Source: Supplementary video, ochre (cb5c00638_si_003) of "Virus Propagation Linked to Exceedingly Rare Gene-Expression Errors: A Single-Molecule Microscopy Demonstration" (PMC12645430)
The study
Phage T7 uses the thioredoxin of its E. coli host as a processivity factor for the viral DNA polymerase. The authors put early stop codons in the thioredoxin gene, fuse a fluorescent protein to its end, and measure phage propagation and thioredoxin amount.

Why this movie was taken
It illustrates the single-molecule localization experiment. Fixed E. coli lacking their own thioredoxin genes carry a plasmid with thioredoxin-mEos2 and an ochre stop at position 11, so full-length fusion requires misreading of the stop. Continuous 405 nm light photoconverts mEos2, imaged at the same time at 561 nm (shown red) in TIRF, about 150 nm deep. Cell autofluorescence and scattering can also give signal; gold beads were added for drift correction. Single panel; 102 nm pixels, field about 26 µm. Exposure 100 ms; recordings lasted 5 or 10 min, but this file's playback timing is not stated. Companion videos show knockout and wild-type-gene cells.

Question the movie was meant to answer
What fluorescent events appear in these cells during illumination, where, and how do they change over time?

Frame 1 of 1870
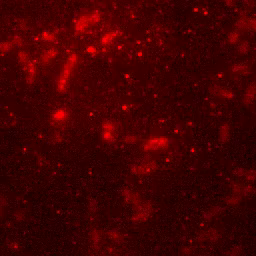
These are fixed E. coli lacking their own thioredoxin genes, in which translation has stopped, so each cell preserves the thioredoxin it held at fixation. Thioredoxin is a small cytoplasmic redox protein that T7 borrows, clamping it onto its DNA polymerase so the enzyme stays on DNA. Here the plasmid copy carries an ochre stop (UAA) at codon 11. Release factors should normally end translation there, long before mEos2; only a ribosome that lets a near-cognate tRNA misread the stop makes the full fusion. The 405 nm light cleaves the mEos2 backbone beside the chromophore, shifting emission into the imaged channel, so individual molecules should switch on, then bleach. Later changes will therefore report photochemistry, not synthesis.

At the start, the cells show mostly weak, diffuse glow: one rod, almost 4 µm long, is lit along its length, while others appear as dim patches, probably because they lie partly outside the TIRF layer. This glow is plausibly autofluorescence plus scatter, though already-converted mEos2 could contribute. One compact body about 1 µm across is much brighter, too broad for a single molecule. Many small puncta lie outside any visible cell; these may be beads, debris or surface-bound fluorophores. One frame cannot identify readthrough product; blinking inside cells would be stronger evidence.

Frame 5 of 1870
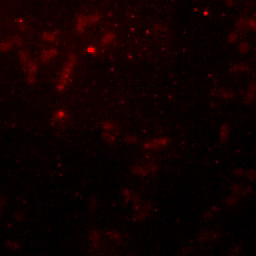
The fixed cells are losing their initial glow, most likely because the lasers are bleaching flavins and other autofluorescent molecules, along with any mEos2 already converted; with synthesis stopped, nothing replaces them. The long rod fades to a faint outline and its neighbours dim too, but the cell-free background also falls sharply, so part of the drop is not cellular. The compact body loses its broad halo and leaves a spot about half a micrometre wide, which could be a few remaining emitters or a scatterer.

Many off-cell puncta have vanished, which argues against the earlier idea that those were gold beads and favours fluorophores stuck to the glass. The bright spot beside the rod's upper end persists, as a bead would. A few new puncta appear off-cell, while fainter ones now stand out in the rod's lower half. Since spots also switch on outside cells, a cellular punctum alone cannot yet be credited to ochre readthrough.

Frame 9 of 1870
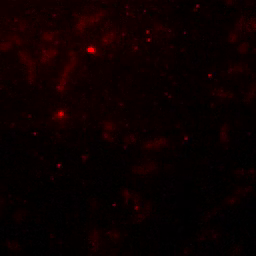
The cells' broad pool of glow keeps draining, though more slowly than at first, while individual emitters switch on and off against it. The long rod is now an even, faint streak: the puncta in its lower half went dark within a couple of frames, leaving only slight brightness at its lower end. Such brief events fit single mEos2 molecules bleaching or blinking, but also short-lived autofluorescent emitters.

One punctum in a dim cell lower in the field has become brighter, making it a candidate readthrough fusion. Yet a bright off-cell punctum near the upper edge has disappeared, and several others have appeared or strengthened away from any visible cell, so non-cellular emitters show the same on-off behaviour.

The spot beside the rod and the core of the compact body stay steady as cells fade. That now favours a gold bead or another stable scatterer for both, rather than the few mEos2 emitters considered earlier for the compact body.

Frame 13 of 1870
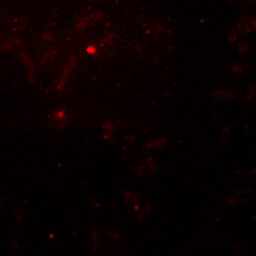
The cells' diffuse glow has now nearly levelled off, so the easily bleached autofluorescence is probably mostly spent, and single emitters turning over dominate the changes. The long rod is only slightly dimmer, with its lower end still a little brighter.

The candidate punctum in the dim cell lower in the field stays lit, while small spots have appeared on two other faint cell patches near the middle. These would fit newly photoconverted mEos2, and hence rare ochre readthrough, but turnover is at least as active off the cells: most of the brighter isolated puncta have gone dark, one of a close pair has switched off, and a new bright spot has lit far from any clear cell. Location and brief lifetime therefore still do not separate fusion from background.

The compact body's core is about a fifth dimmer while the spot beside the rod is not, so the two do not vary together. One dimmer view cannot tell bleaching from fluctuation, so a gold bead remains possible for both, and bleachable fluorophores in the body remain an alternative.

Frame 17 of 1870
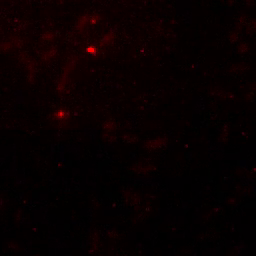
The fixed cells' emitters have turned over almost completely. The candidate punctum in the dim cell low in the field, lit in the last two notes, has gone dark, as have both spots on the faint cell patches near the middle. Going dark while the diffuse glow of those patches remains fits a few or single mEos2 molecules bleaching or entering a dark state, so readthrough fusion stays possible. A new punctum has lit at the edge of a faint cell near the top.

Off the cells, however, several bright puncta have also vanished and others have appeared, with one dim spot persisting, so the background still mimics the expected signal. The long rod fades slightly further and loses its brighter lower end, probably continued bleaching.

The compact body's core has brightened again, so its earlier dimming was fluctuation and does not show bleaching; it could be a scatterer or a cluster of blinking emitters. The bead-like spot stays steady.

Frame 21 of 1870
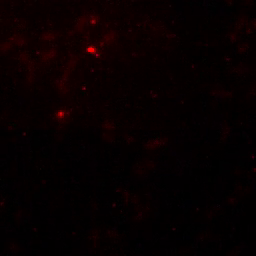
The fixed cells still show sparse switching of individual emitters over an almost constant residual glow. The punctum at the edge of the faint cell near the top stays lit in the same place, as expected for a molecule locked by fixation, and remains the best candidate readthrough fusion. A dimmer spot has lit at the pole of the faint cell just beyond the bead-like spot. Either could be photoconverted mEos2, but one or two events in so many cell patches would mean very little full-length thioredoxin is being detected so far.

Emitters outside the cells are at least as active: one has lit beside the long rod and another next to the bead-like spot, while several earlier ones have gone dark. A few off-cell puncta also persist, so neither persistence nor switching identifies the fusion.

The long rod fades a little more. The compact body dims slightly again, within its earlier fluctuation, and the bead-like spot is unchanged.

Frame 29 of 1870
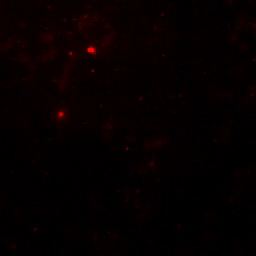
The fixed cells' residual glow is still slowly bleaching, so my "almost constant" was too strong: the long rod and most faint patches are dimmer, while individual emitters turn over faster. The best candidate, at the faint cell near the top, went dark early in this interval, and the dimmer one at the pole beyond the bead-like spot followed. Each disappearance fits mEos2 bleaching or entering a dark state, but does not prove its identity.

New candidates have lit just at the rod's upper end and within a faint cell patch below the middle. The latter overlaps cell glow more clearly and could be a newly photoconverted readthrough fusion. The rod-end spot sits on the boundary, so it could equally be on the glass.

Off-cell turnover matches this pace, and one punctum below the bead-like spot dims then brightens, so blinking is not specific to cells either. Any readthrough signal remains sparse against that background. The bead-like spot and compact body hold steady.

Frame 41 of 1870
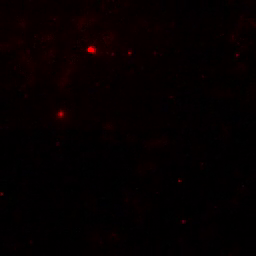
The fixed cells now yield fewer convincing single-emitter events than the glass around them. Both recent candidates, at the rod's upper end and in the faint cell patch below the middle, went dark almost at once, while that patch's diffuse glow remained. That fits single mEos2 molecules bleaching or entering dark states. Weak spots then appeared briefly at the ends of two faint patches near and below the middle, but they were soon gone and too dim to assign to readthrough fusion.

The clearest emitters lie in cell-free areas. One flashed brightly to the side of the compact body and vanished, another brightened before fading, and several lit late and are still on. These may be contaminants or fluorophores on the glass, possibly including mEos2 released from cells. Any ochre readthrough signal in this interval therefore does not exceed background.

The rod and its neighbours dim slightly further, consistent with slow autofluorescence bleaching. The bead-like spot stays bright and the compact body remains within its earlier fluctuation.

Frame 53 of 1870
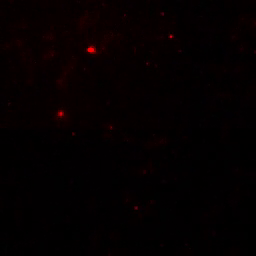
The fixed cells again show a few candidate mEos2 events over a nearly unchanged residual glow, slightly more than in the last interval. By the end, a punctum is lit at the edge of the faint patch near the middle, a dimmer one in the patch below it, and another at the margin of a patch lower down, where a weak spot had lit nearby shortly before. These emitters were not distinct earlier in the interval, so they fit newly photoconverted readthrough fusion. Overlap with cell glow is only partial, however, and a few coincidences are expected by chance.

Off the cells, the bright puncta that had lit late went dark early in this interval, others flashed briefly, including one beside the rod's lower end, and new ones have lit in the upper part of the field. Short-lived emission is therefore still shared with the background, and readthrough remains unproven.

The rod has hardly faded, so its bleaching has become very slow. The compact body and bead-like spot persist.

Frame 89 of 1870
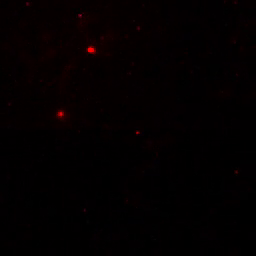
The fixed cells' emitters have turned over completely again, and this interval brings the best-placed candidate so far: a bright punctum lights on the upper part of the long rod, then is dark by the next sampled view while the rod's glow remains. A single photoconverted mEos2 that soon bleaches would look like this, so it may be one molecule of readthrough fusion, though a fluorophore on the glass beneath the rod would look the same.

The three candidates from the last note went dark early. Later spots include a fleeting one by the bead-like spot and, now, one at the edge of the faint cell near the top.

Cell-free areas still produce equally bright, equally brief events, including one now lit near the middle. A faint off-cell emitter near the field's edge reappears at roughly the same place, suggesting blinking rather than permanent bleaching.

The rod and faint patches dim further, so slow autofluorescence bleaching continues. The compact body and bead-like spot persist.

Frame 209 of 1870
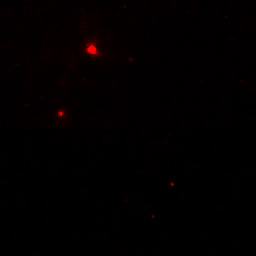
The fixed cells now give several brief candidate mEos2 events, and the long rod gives the clearest. Its upper end carries short-lived spots early in the interval, and a brighter, diffraction-sized punctum then lights in its lower half and is dark again within a few frames while the rod's glow remains. Each would fit a readthrough fusion converting and bleaching. The punctum at the faint cell near the top has gone dark.

Emitters on the glass still outnumber those in cells, and two bright ones now lit in the lower field lie away from clear cell glow. Cells cover only about a tenth of the field, however, so raw numbers favour the glass; per unit area the cells fire somewhat more often, though too few events have accumulated to be sure.

The bead-like spot beyond the rod's upper end enlarges slightly, recovers, then flares into a broader, lopsided patch. The compact body stays steady, so a general laser or focus change is unlikely. A single mEos2 is improbable; a bead whose signal fluctuates, or bright emitters beside a scatterer, fits better.

The rod's residual glow falls by about half, consistent with slow autofluorescence bleaching.

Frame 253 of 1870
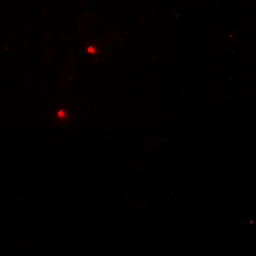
The fixed cells still yield only weak, short-lived candidate mEos2 events. Faint spots light along the long rod partway through the interval, and a dim punctum is now on its flank near mid-length, close to where one of those spots appeared. A readthrough fusion locked by fixation could blink back this way, but the signal is near the noise and two neighbouring emitters are equally possible. The rod's residual glow barely changes.

Off the cells, both bright puncta in the lower field are gone, and others flash elsewhere more brightly than anything on the rod, including one now near the field's edge. Cells still show no excess over background.

The flare at the bead-like spot is over by the next sampled view, and its compact core then stays steady. That favours a stable scatterer with a transient emitter beside it over a wholly blinking cluster. The compact body fluctuates independently and ends brighter, so it more likely contains switching fluorophores.

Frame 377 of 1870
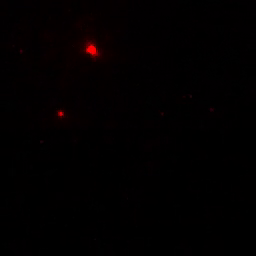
The fixed cells now light up more often than the glass beside them. The punctum on the long rod's flank goes dark early, faint spots light on its upper part, and near the interval's end a bright, diffraction-sized punctum flashes at its lower end, as bright as many emitters on the glass and gone within a few frames. Other faint cell patches flash as well. Per unit area the cells give between two and three times as many events as their surroundings, so something inside them is switching on. The shifting positions on the rod fit different molecules better than one blinking readthrough fusion. The emitters could be mEos2 made past the ochre stop, but cellular autofluorescent molecules that blink would be enriched in cells too, so location alone does not identify them. Single emitters also keep flashing in cell-free areas, including several now lit well away from the rod.

The long rod's diffuse glow has sunk to a few percent of its starting level.

The bead-like spot stays steady, then flares again into a similar broad, lopsided patch. This recurrence weakens my idea of a passing emitter beside a scatterer: a bright source that fluctuates at this site is more likely, and too intense for one mEos2. The compact body does not brighten with the flare, so a general rise in illumination is unlikely.

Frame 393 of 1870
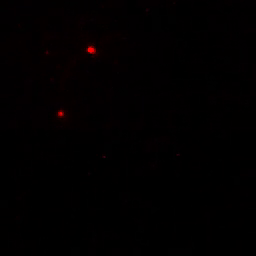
The fixed cells still give almost no convincing readthrough events. One weak spot lights near the long rod's lower end and is gone by the next sampled view, as a single photoconverted mEos2 might be, but it is close to the noise. The rod's residual glow is still just traceable as a faint streak, so it has not bleached away completely.

Emitters on the glass remain easier to detect. All those lit at the start go dark, one beyond the bead-like spot brightens across two sampled views and vanishes, and new ones are now lit mid-field and beside the rod, about a micrometre from its axis. Cells thus show no excess over background.

The bead-like spot's flare subsides, returns once and subsides again, which fits a fluctuating bright source rather than one mEos2 molecule. The compact body also brightens slightly during the return, so a small shared illumination or focus fluctuation, which I had called unlikely, may contribute.

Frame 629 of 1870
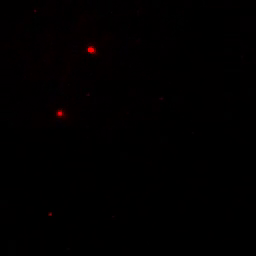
The fixed cells continue to switch single emitters on and off, about twice as often per unit area as the surrounding glass. The events are spread over many faint cell patches; on the long rod only one weak punctum stands out, briefly, in the lower part early on. Molecules inside the cells must account for the excess, and rare mEos2 fusions made by ochre readthrough would fit, but blinking autofluorescent molecules would produce the same enrichment. Nothing in this movie alone distinguishes them.

The rod's residual glow is now a nearly constant trace, so whatever remains there is hardly bleaching.

Emitters on the glass keep switching too. One, about three micrometres below the bead-like spot, lights, goes dark and faintly returns at the same place, as a blinking fluorophore would; mEos2 is known to return from dark states (PMC7536177), so some may be fusion released from cells. A bright punctum is now lit low in the field, away from visible cell glow.

The bead-like spot flares briefly more than once early in the interval and then holds steady, while the compact body does not follow it closely. Neither shows any net bleaching, as expected of a gold bead.

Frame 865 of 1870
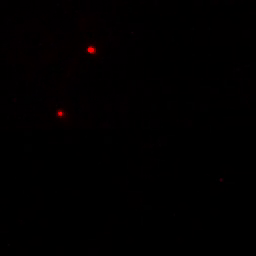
The fixed cells give a clear candidate in this interval: a diffraction-sized punctum lights in the lower half of the long rod and is dark within a few frames. Later a weaker one lights about 0.2 µm from that position, stays on for several frames and is gone by the end. Both fit newly photoconverted mEos2 fusion made by ochre readthrough, and the separation suggests two molecules, though an autofluorescent emitter in the cell or a fluorophore on the glass beneath it would look alike. Over all the cell patches, events are no more frequent per unit area than on the glass this time. The rod's trace of residual glow has stopped fading measurably.

Emitters on the glass keep turning over. The bright one low in the field goes dark early, several light together midway, a brighter one flashes near the upper edge, and just a single clear punctum is lit now, far from cell glow.

The bead-like spot flares slightly once early in the interval and is otherwise steady. The compact body brightens and dims a little without moving.

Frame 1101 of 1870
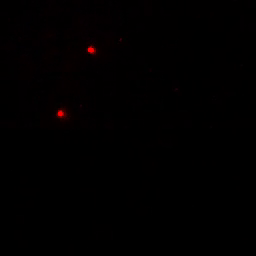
The fixed cells show no strong readthrough candidate on the long rod in this interval: only a weak spot lights near its lower end and is gone within a few frames. The rod's residual glow remains a faint but steady trace, so bleaching there has essentially finished; the other cell patches are faint as well. The cells have not moved, so an emitter can still be placed against their early outlines, and by that measure the cells light up only slightly more often per unit area than the glass, too little to be sure of a difference.

Single emitters keep appearing sparsely, most for only a few frames. One lights about a micrometre from the compact body, another similarly close to the bead-like spot, and others well away from both. Such brief events fit mEos2 converting and bleaching, but also autofluorescent molecules and contaminants, and their continuing pace shows that the source is not yet exhausted.

The compact body fluctuates and then, late in the interval, rises to about one and a half times its former brightness, without moving. The bead-like spot broadens briefly on its own schedule. Their lack of synchrony argues against the shared illumination or focus change suggested earlier, and fits independent fluctuating sources.

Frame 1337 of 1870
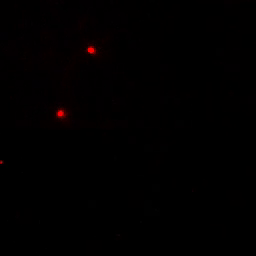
The fixed cells produce one of their clearest candidate readthrough events: early in the interval a bright, diffraction-sized punctum lights at mid-length on the long rod and is dark again within a few frames. A weaker one follows in the rod's lower half. Other faint cell patches flash too, and per unit area the cells give well over twice as many events as the surrounding glass. The convertible or blinking molecules inside the cells are therefore not yet exhausted. A single mEos2 fusion made past the ochre stop, locked in place by fixation, would look like the rod event; a blinking autofluorescent molecule in the cell would also be enriched there, so identity stays open.

Sparse emitters keep lighting elsewhere, including a pair in the upper part of the field and one now at its edge. These short events mostly do not return, which fits different molecules converting and bleaching rather than a few long-lived blinkers.

The bead-like spot flares early and quickly recovers while the compact body is relatively dim; the compact body brightens later, again suggesting independent sources.

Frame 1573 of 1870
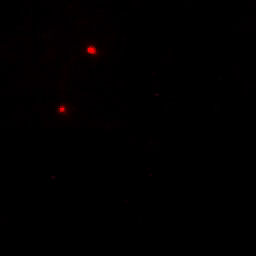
The fixed cells give another clear candidate readthrough event: a punctum appears weakly near mid-length on the long rod's faint trace, brightens to a distinct diffraction-sized spot and is dark within a few frames. At the same time another lights about two micrometres beyond the bead-like spot, at a faint cell. A fainter spot appears on the rod later. The bright mid-rod spot lies only about 0.1 µm from one that lit there earlier, so one blinking mEos2 fusion could explain both, but neighbouring molecules fit as well. Single fusions converting and bleaching would look like this, and cells again light up more than twice as often per unit area as the glass; yet emitters also flash away from visible cells, and cellular autofluorescent blinkers remain possible.

The compact body dims back toward its earlier level and keeps its place until late, then relocates by about half a micrometre within roughly ten frames while the bead-like spot stays put, which excludes stage drift. Nothing bright remains at its old position, so it was probably a loosely attached particle that slipped, although different emitters switching is possible. Small height changes in the TIRF layer could contribute to its fluctuations. The bead-like spot brightens briefly several times without moving.

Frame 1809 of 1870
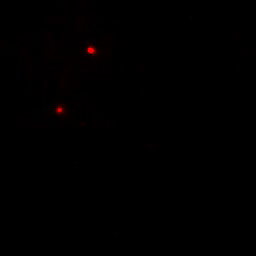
The fixed cells still produce rare, weak emitter events. On the long rod's faint trace, one punctum lights near the end closer to the compact body and stays on for roughly ten frames, and a faint one lights later around mid-length and is soon gone. The second lies about 0.2 µm from the bright spot reported last time, so a different molecule is the likelier source, though the signal is weak and its position uncertain. In this interval the cells light up no more often per unit area than the glass, and brief emitters away from the rod include two brighter ones low in the field. Nothing here suggests a late burst of full-length thioredoxin.

The compact body no longer holds still: it creeps by about a tenth of a micrometre, then near the end shifts by about a third of a micrometre over roughly 20 frames, while the bead-like spot stays put. This gradual movement strengthens the loosely attached particle reading over switching emitters. The bead-like spot flares repeatedly into the same lopsided shape and recovers, with the compact body little changed, so its source fluctuates locally.

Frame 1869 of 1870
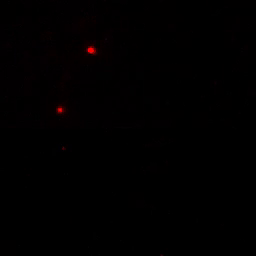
The fixed cells end the recording still giving occasional single-emitter events. The brightest candidate lights about four micrometres from the bead-like spot, at the margin of a faint cell patch beside the long rod, and is soon dark; later another lights about half a micrometre away in the same patch. Both could be mEos2 fusion in that cell. No distinct punctum lights on the long rod, whose trace of glow has not faded further. Another emitter, about four micrometres below the compact body, comes on and stays lit in one place to the end, so it is immobile and unusually long-lived; it could be mEos2, but no visible cell surrounds it.

The bead-like spot flares once more and recovers. The compact body jitters back and forth by a pixel or two without that spot following, as a loosely tethered particle might.

Over the whole recording, the cells lit up nearly twice as often per unit area as the glass around them, so some emitters do belong to the cells. That fits very scarce full-length thioredoxin past the ochre stop, but blinking autofluorescence would be enriched in the same way; only an excess over knockout cells would show readthrough.

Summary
T7 borrows host thioredoxin to keep its DNA polymerase on DNA. Here the ochre stop should end translation at codon 11, so a ribosome must misread it to make thioredoxin-mEos2. Fixation stops synthesis, and 405 nm light can only convert fusion already present. Playback timing is unstated, so I give frame numbers.

At frame 1 the cells show a broad glow. It falls to about a third by frame 13, a seventh by frame 41 and a few percent by frame 377, then hardly changes. Knockout cells in the companion video lose their glow on almost the same early course, so it is autofluorescence and scatter rather than mEos2. Wild-type-gene cells do the opposite: their glow rises over the first dozen frames, as mEos2 converts, then decays over hundreds. Sparse diffraction-sized puncta switch on and off throughout, mostly for a few frames, becoming rarer. Two bright sources persist without net bleaching: the bead-like spot, which flares repeatedly (frames 209, 377), and the compact body, which shifts late. Both are too bright for single mEos2 molecules and are probably gold beads.

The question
The movie shows three kinds of signal: a bleaching cell glow (frames 1–377), brief single-emitter events, and persistent bead-like sources. Glass emitters are more numerous, because cells cover only about a tenth of the field, but per unit area the cells fire nearly twice as often; the density is flat outside them and rises to about 2.4 times that level inside. The long rod carries seven bright events, between frames 53 and 1421, against about one expected from glass. So cells hold emitters of their own, and they continue late (frames 1109, 1417, 1817). This does not establish readthrough: in the knockout video, events are concentrated in the cells at least as strongly (about twofold overall, threefold inside). Scarce full-length fusion fits, and nothing resembles the filled wild-type cells. Display scaling differs between videos, so event counts should be compared only within each.

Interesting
First, what blinks inside knockout cells? Autofluorescent molecules are my best guess, with moderate confidence, since no mEos2 fusion should be there. Counts per cell, brightness and on-times at matched laser power and scaling would show whether ochre cells exceed it.

Second, bright spots light at mid-length on the long rod at frames 1109 and 1417, about 0.1 µm apart, and a faint one at 1769 lies 0.1–0.2 µm from them. Red mEos2 can return after long dark states (cited in PMC7536177), so one blinking fusion is possible; neighbouring molecules seem as likely. Uncompressed localization data could decide.

Third, the compact body loses a halo about 1 µm wide early (frames 1–5), keeps a bright core, jumps about half a micrometre near frame 1549 and moves again near frame 1805, while the bead-like spot stays put. I am confident that it moves independently; a gold bead loosely attached to a cell or cell fragment is my guess. A mobile bead would spoil drift correction, so fiducials should be checked against each other.

